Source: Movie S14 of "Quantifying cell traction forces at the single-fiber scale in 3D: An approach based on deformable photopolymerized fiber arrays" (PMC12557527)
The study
The authors print suspended hydrogel fibers by two-photon polymerization, coat them with far-red-labelled fibronectin, and seed cells on them. Each fiber is segmented in 3D; its deflection is the distance from the straight line joining its anchored ends. A finite element model converts deflection to force, only where cell and fiber meet. Forces along the fiber axis are not measured.

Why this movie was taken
It is one of several macrophage examples, testing the method on an immune cell. A mouse Lifeact-GFP macrophage (segmented, blue) is on one layer of soft fibers (exposure 600 µs, stiffness 1.8 nN/µm, length 160 µm, nominal spacing 10 µm). Left pair: fibers coloured by deflection (0 to 4.5 µm). Right pair: fibers coloured by force density (0 to 0.75 nN/µm). The caption lists maximum projection, top and side views; which image is which is not labelled. Bottom: contractility (summed force, nN) against time (min). Total 130 min; no scale bar.

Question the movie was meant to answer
Does the macrophage deflect the fibers, where, and how do its shape and contractility behave over time?

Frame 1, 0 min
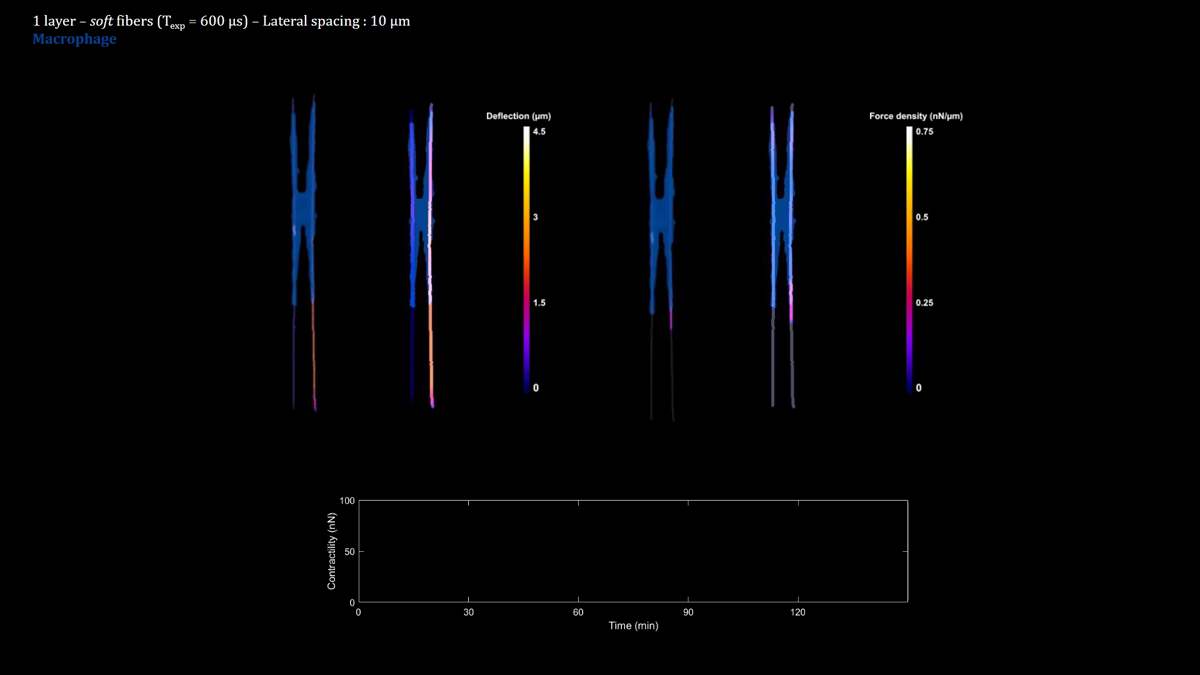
A mouse macrophage is strung between two suspended fibronectin-coated fibers, which serve as both its footholds and its force gauges. In macrophages generally, integrins bind fibronectin, actin polymerization extends protrusions, and myosin II pulls on the adhesions. Lifeact-GFP labels F-actin, but here it is reduced to a cell outline, so actin organization and adhesions cannot be read. The experiment asks whether this immune cell, usually a weaker puller than a fibroblast, bends soft fibers measurably, and whether its pull changes as its shape does.

The cell has already spread into an H: a compact body bridges the gap, and four long arms follow the fibers in both directions, covering more than half of their visible length. With no adhesive surface between the fibers, the arms probably extend by contact guidance; macrophages on patterned surfaces also cross nonadhesive gaps if they keep hold of fibronectin (PMC10427406).

The fibers are still almost straight and parallel, so the cell has barely drawn them together. One fiber nevertheless reads about 2.5 µm of deflection, its partner near zero. That reading stays level beyond the cell almost to the anchor, then falls abruptly, whereas a bent, anchored fiber should straighten gradually. A misplaced reference line is therefore likelier than strong one-sided pulling. The clearest force density, about 0.2–0.3 nN/µm, lies at one arm's end on that fiber. The contractility trace is still empty, and axial pulling by the arms would go unmeasured.

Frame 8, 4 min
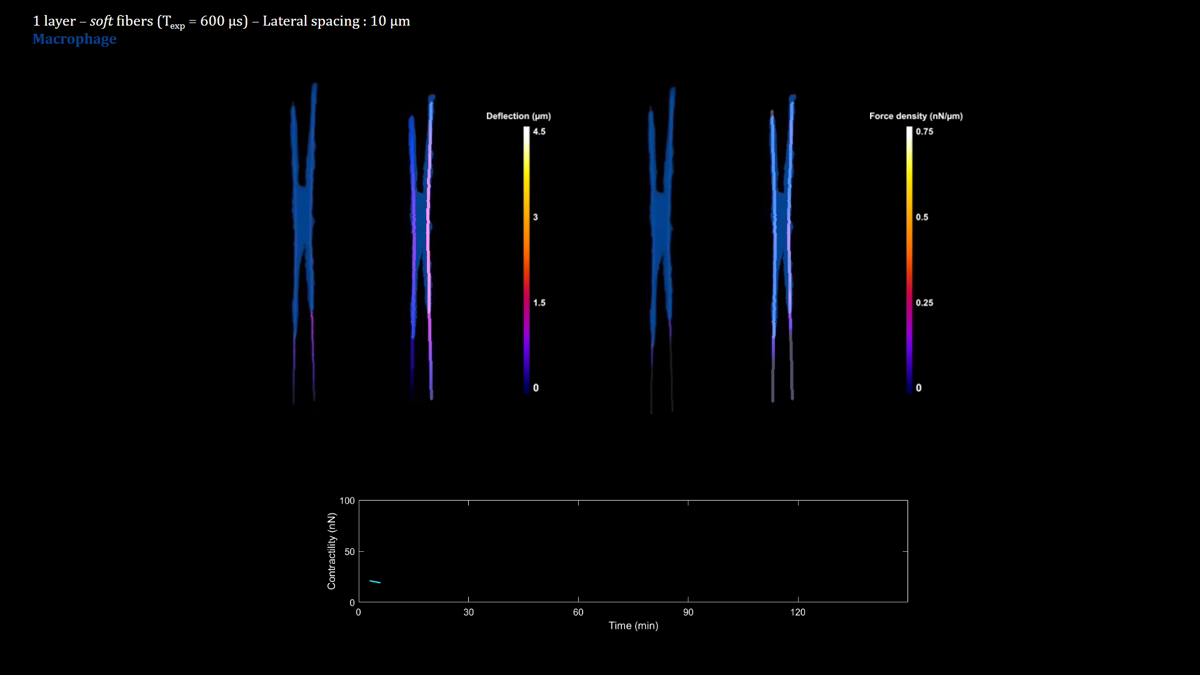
The macrophage is now pulling its two fibers toward each other while lengthening its grip on both. The fibers bow inward at the cell body by roughly 1.5 µm each, turning the H into a narrow-waisted X. The less deflected fiber now reads roughly 1 µm beside the body. The exposed part of its partner falls from about 2.5 to 1 µm and now tapers toward the anchor, as a bent fiber should, which supports a reference error in the first reading. The nearly matched inward bowing is the better evidence of active pulling across the bridge.

All four arms lengthen, most clearly one diagonal pair, by roughly 10–15 µm judged from the fiber spacing, and the bridge doubles in length to about 34 µm along the gap. Actin-driven protrusion is probably fast here, with new adhesions forming along the fibronectin. The force hotspot at the arm end fades, and contractility starts near 20 nN, dipping slightly. Spreading has therefore not yet raised total transverse pull, though two points make no trend.

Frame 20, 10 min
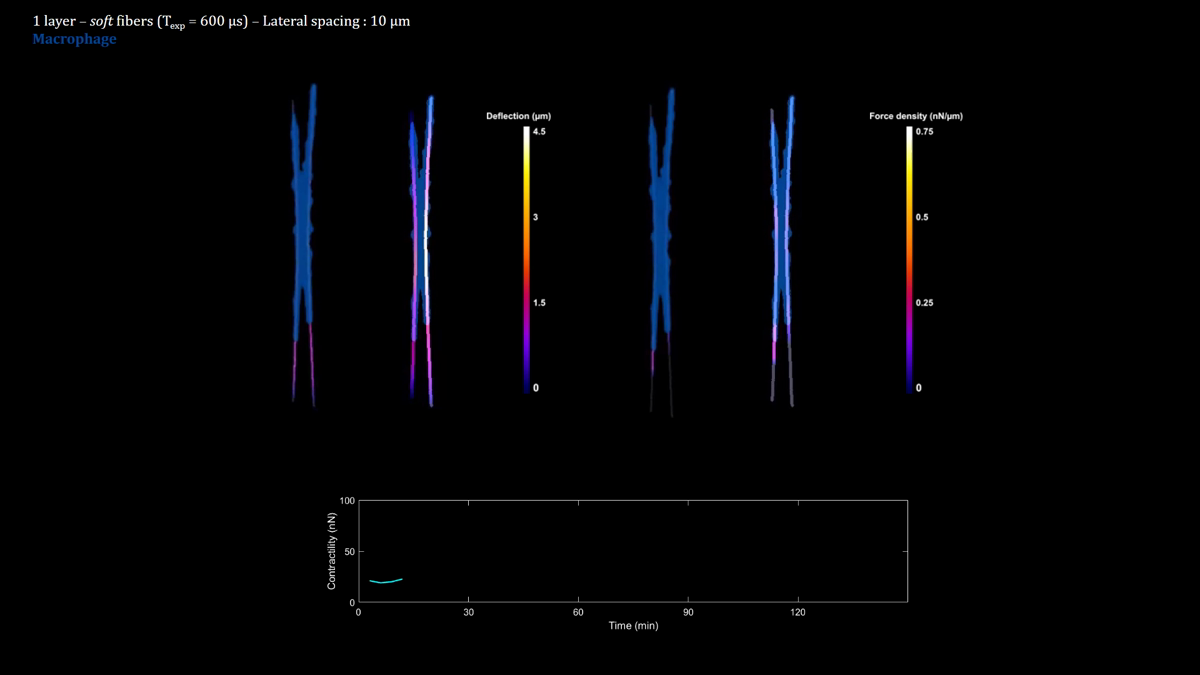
The macrophage is drawing its two fibers closer while its body zips up the gap between them. The bridging region lengthens from roughly 35 to 60 µm, judged from the fiber spacing, closing mainly the wedge between one pair of arms. Pulling and zipping may reinforce each other: inward force narrows the wedges, and cortex and membrane can then span them more easily. Fibroblasts on suspended fibers likewise fill the gap to a neighboring fiber with a cell sheet that then pulls it inward within minutes (PMC7374753).

Seen from above, the gap at the body shrinks by a further 2 µm and both fibers bow inward almost equally, by about 2.3–2.5 µm. This strengthens the case for active inward pulling. The 3D readings remain unequal, with the less deflected fiber near 1–1.5 µm and its partner higher, so that difference is probably out of plane or in the reference line. Contractility only recovers from its dip, to about 23 nN, so bending has grown more visibly than summed transverse force.

The arms no longer lengthen together. One on the less deflected fiber shortens by several micrometres while the diagonally opposite arm advances modestly, suggesting local adhesion turnover. Force density reaches about 0.2 nN/µm just past the other arm tip on that fiber, perhaps at a thin, poorly segmented contact. Small bulges on the body's outer flanks could be ruffles or blebs.

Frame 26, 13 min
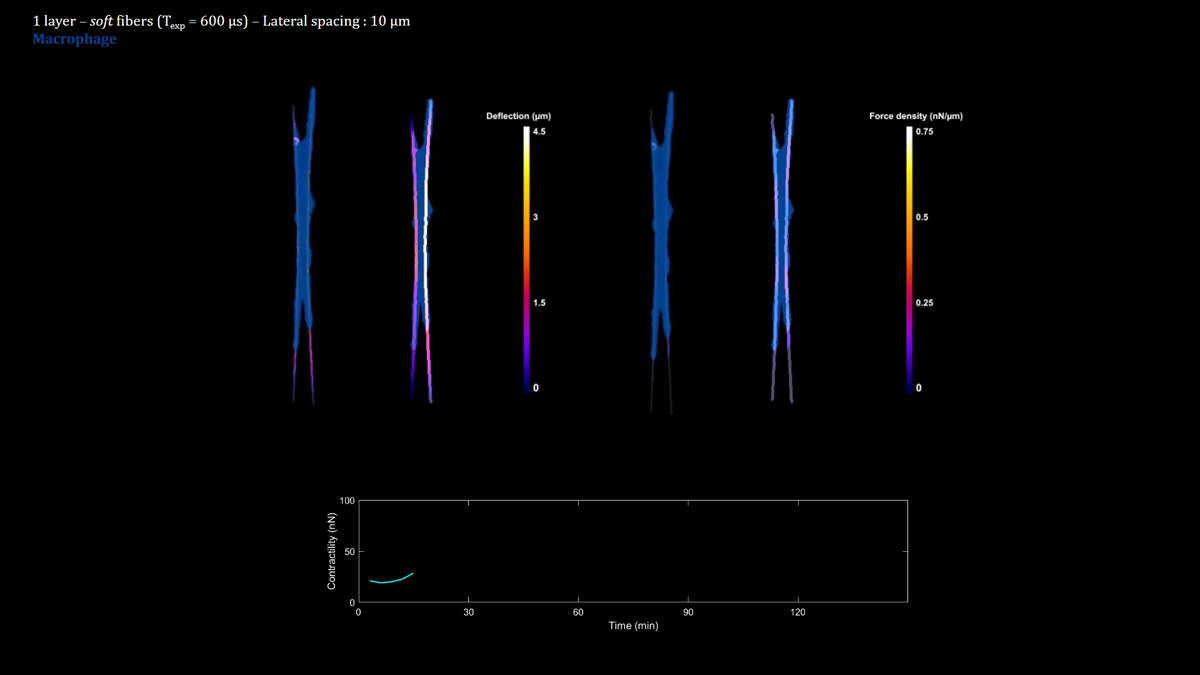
The macrophage is pulling harder while its body absorbs one of its arms. Contractility climbs from about 23 to 28 nN, the first clear rise, so summed force now follows the bending. The more deflected fiber reads near the 4.5 µm ceiling along a longer stretch, and its partner bends slightly more, to about 1.5 µm.

The bridge lengthens from roughly 60 to nearly 80 µm, mostly by filling one wedge by about 15 µm. There, the arm on the less deflected fiber thins and its tip retreats about 5 µm, while the arm beside it holds. Cell material is probably being redistributed from arm to bridge. A larger bridge could pull along more fiber length, which may explain the higher force.

At the opposite end both arms creep forward by 3–5 µm, and one enters the stretch that carried force beyond its tip. That fits an unsegmented leading contact, without proving it. Most flank bulges have flattened or changed within 3 minutes, consistent with ruffles or blebs.

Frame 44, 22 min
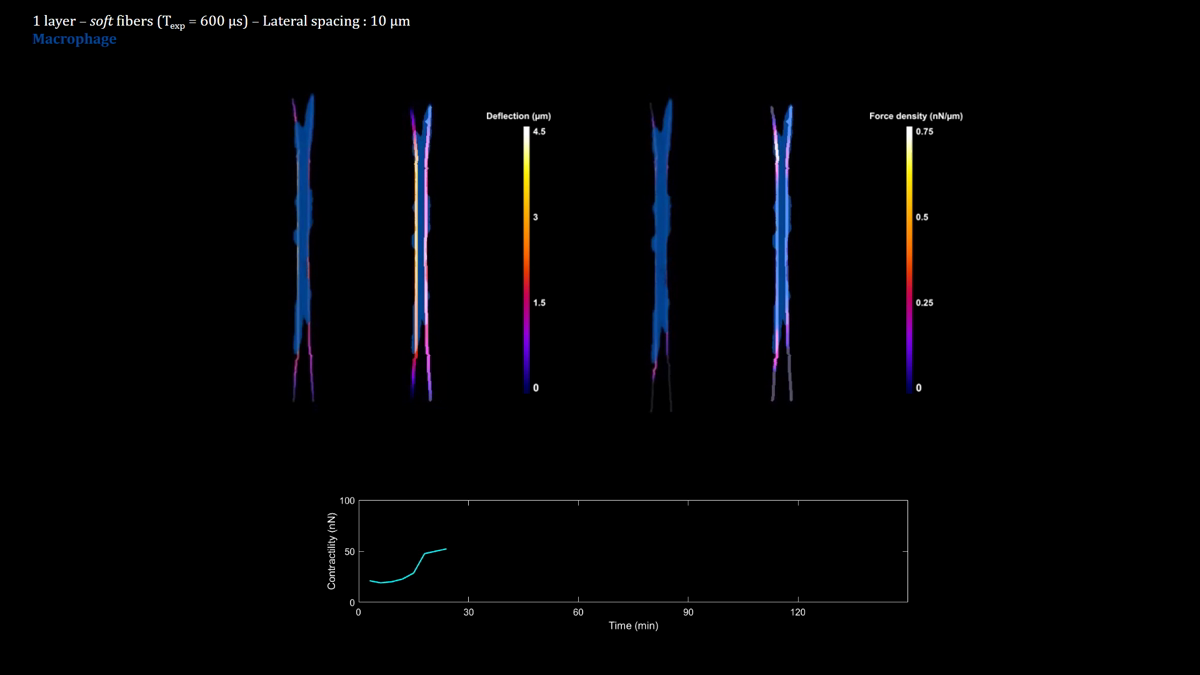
The macrophage nearly doubles its pull while spreading the load outward along both fibers. Contractility jumps from about 28 to 48 nN within one 3-minute step, then levels off near 52 nN. The fibers do not pinch further: at mid-body the gap widens by nearly 1 µm and each fiber's inward bow eases from about 2.5 to 2 µm, while bending grows toward one end of the cell. The fibers become straight and parallel beside the body and turn sharply near its ends. Pulling closer to the anchors takes more force for the same bending, which can explain more force without a deeper bow. The less deflected fiber's reading rises to about 3 µm or more while its partner's falls, but the view from above shows no such exchange, so load sharing cannot be read from this.

During the jump, the arm that had retreated on the less deflected fiber advances by about 4 µm, then slips back, so protrusion was brief. New adhesion near the cell's ends or faster myosin II activity could explain the jump. Force density remains highest near the two arm ends on this fiber; the brief strong banding between them barely altered contractility and is probably a reconstruction artifact.

The bridge lengthens to nearly 100 µm as both wedges fill, nearly absorbing one arm on the partner fiber. Continued filling at plateau force suggests bridge length alone does not set pull.

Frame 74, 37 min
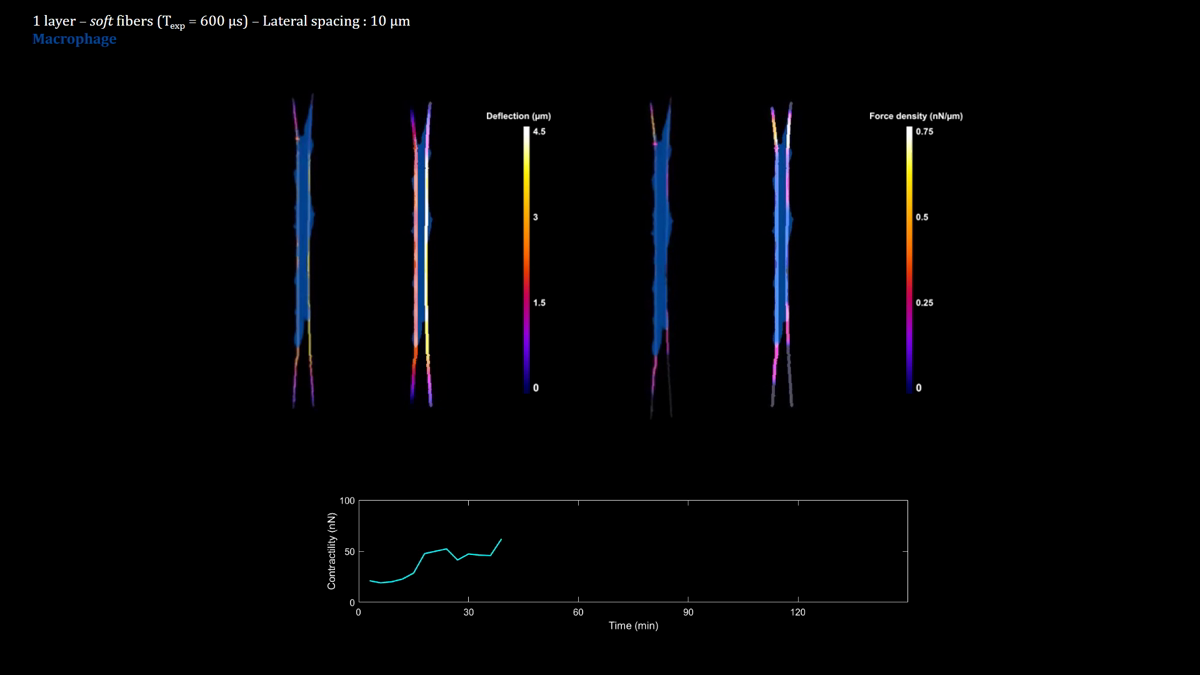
The macrophage shortens its reach at one end while its measured pull rises. Its long arm on the more deflected fiber thins and retreats by about 5 µm, and the neighbouring arm withdraws by about 9 µm, mostly in the last step. The bridge stays near 100 µm, leaving a blunter, rod-like cell.

Pull is not held steady: contractility falls from about 52 to 42 nN, recovers to 46–47, then jumps to 62 nN as the second arm retracts. Force density rises at this end on both fibers, to roughly 0.5 nN/µm or more, including where the cell outline has withdrawn. Some force has extended about 10 µm past most arm tips, advancing or not, so the method probably counts contact beyond the visible outline. In the last step that stretch doubles to about 20 µm at both ends of the less deflected fiber, although the arm at the far end barely moves. A change in how the fiber was reconstructed fits this better than retraction tethers at one end, and part of the jump to 62 nN may come from it.

The less-bent fiber's reading rises to about 3–3.5 µm or more, then drops to about 2, while its partner stays near the ceiling. From above, both fibers keep an inward bow close to 2 µm, so the extra force is not accompanied by deeper bending.

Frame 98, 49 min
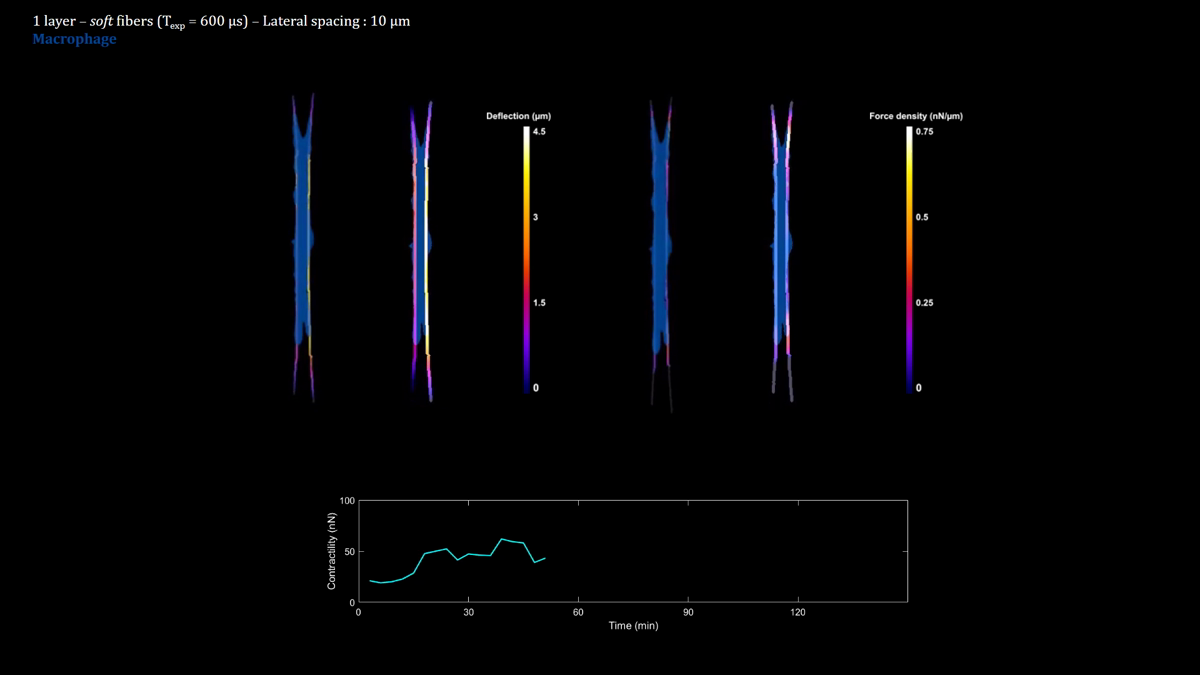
The macrophage swaps protrusions at one end, sending an arm back along the less deflected fiber while withdrawing its neighbour, and loses about a third of its pull. The first arm regrows by roughly 14 µm in two bursts, between 41 and 43 min and again by 49 min, reopening a V-shaped wedge. The arm beside it on the partner fiber retreats by about 8 µm over the same interval. A shorter prong re-emerges at the opposite end on the partner fiber.

Such fast regrowth suits adhesions left behind on the fibronectin. Force beyond this tip fades as the arm returns, while a new hotspot appears beyond the neighbouring tip as that arm withdraws. The strong banding along the same fiber at 41 min barely moves contractility and is probably another reconstruction artifact.

Contractility drifts from 62 to 58 nN, drops to 39 in one step, then recovers to 43. The less deflected fiber relaxes to about 1.5–2 µm, and from above its inward bow eases to about 1.3 µm, while its partner keeps about 2 µm. Adhesion slippage or a myosin II lull could explain the drop. But a cell joining only two fibers must pull them equally overall, so the lasting asymmetry probably also reflects fiber differences, rest shape or segmentation.

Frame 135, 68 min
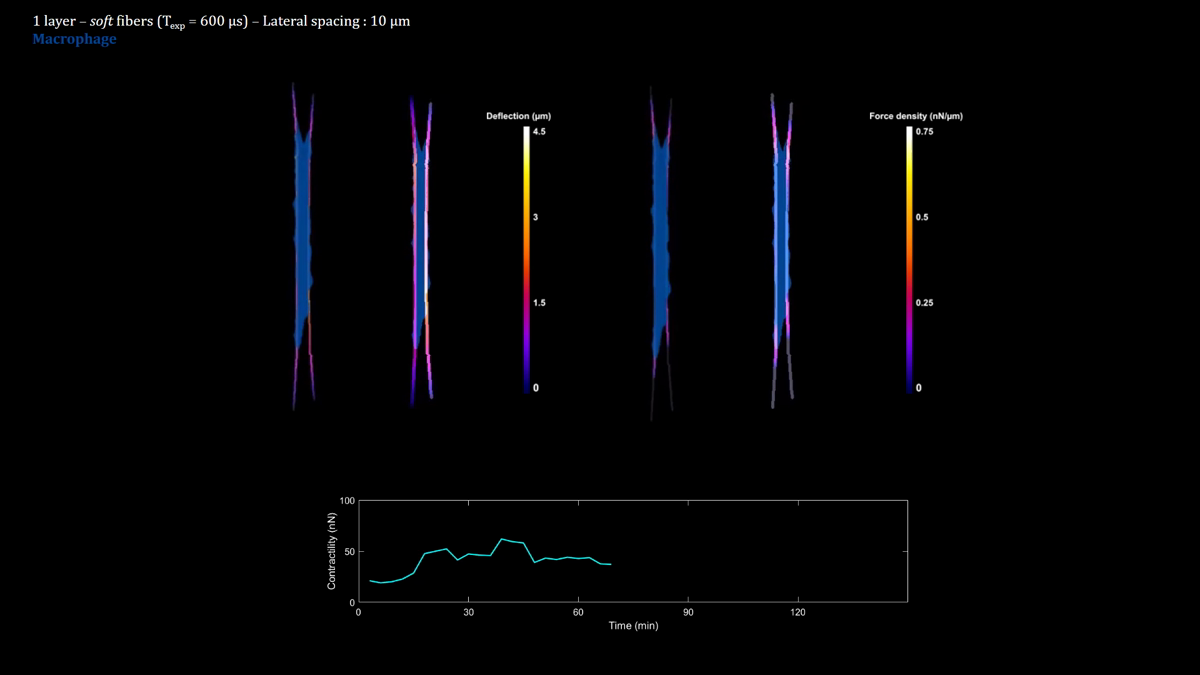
The macrophage settles into steady pulling, then eases slightly, while drawing in most of its arms. Contractility holds at 42–44 nN for about 12 minutes, then slips to 37–38 nN around 65 min. The rod-like body persists, while its flank bulges change between frames.

The regrown arm on the less deflected fiber is mostly gone by 56 min, its neighbour on the partner fiber keeps withdrawing by about 7 µm, and the prong at the opposite end on the partner fiber withdraws by several micrometres. As the first arm retracts, force density beyond its tip again reaches about 0.5–0.6 nN/µm, then fades, reappears and fades while it stays short. Such flicker at a nearly still tip fits unstable contact reconstruction better than a cell tether.

Deflection decouples from force: the less-bent fiber climbs to roughly 3–4 µm at steady contractility, then both fibers' readings fall between 65 and 68 min with almost no further force loss. From above, that fiber keeps an inward bow of only 1.1–1.5 µm throughout, and the gap barely changes. Out-of-plane movement or a shifted reference line is therefore likelier than repeated pulling and relaxation by the cell. Earlier swings in load sharing may partly share this cause.

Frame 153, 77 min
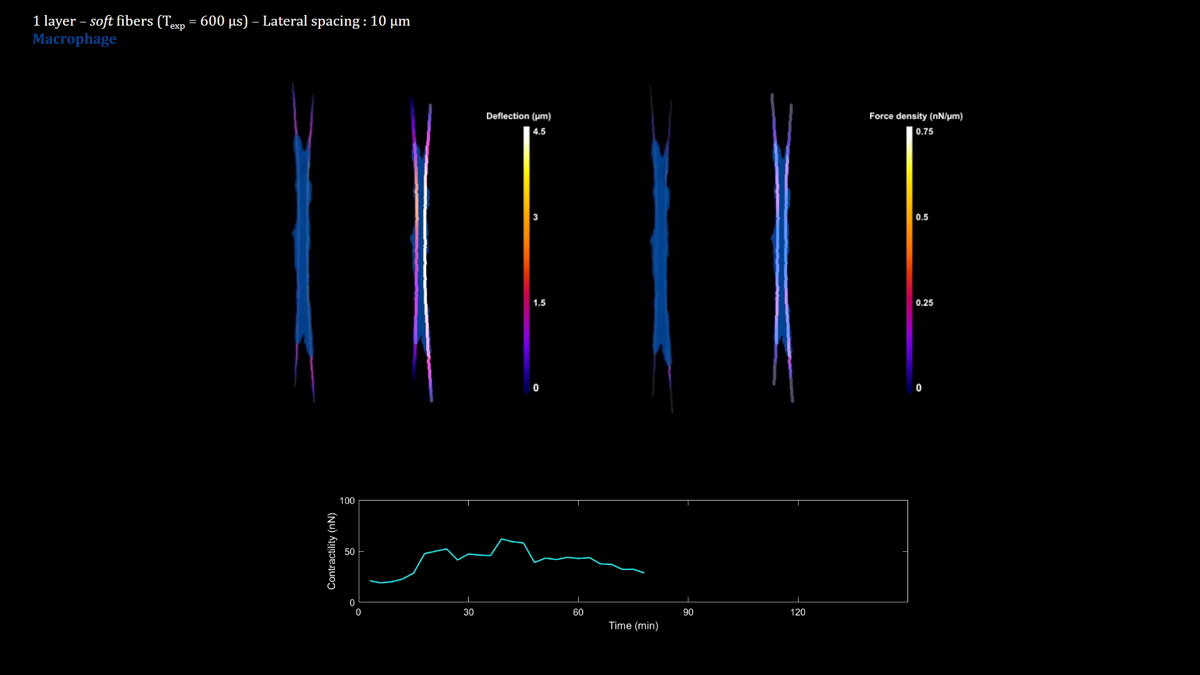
The macrophage is easing its total pull while throwing a new arm along the more deflected fiber and creeping toward that end. Contractility slips from about 37 to 29 nN in uneven steps, its lowest since the early jump. Over the same interval the withdrawn prong on that fiber regrows by roughly 20 µm, mostly between 71 and 74 min, so extending a long arm again brings no extra pull. At the opposite end both arm tips and the wedge between them withdraw by about 3–5 µm, so material is moving forward as a whole. Actin-driven protrusion and contraction are probably regulated separately here.

Force density near the arm ends brightens at 71 min to about 0.3–0.4 nN/µm, then fades by 77 min to a weaker, more even load along the cell. Yet in the last step the fibers sit about 1.5 µm closer together and bow smoothly again, by roughly 2 and 3 µm seen from above. A fiber anchored at both ends bends more per nanonewton when loaded near its middle, so redistributed force could explain more bending with less total pull. The change is abrupt, though, and the fiber outlines turn ragged in the same image, so a segmentation change is also possible.

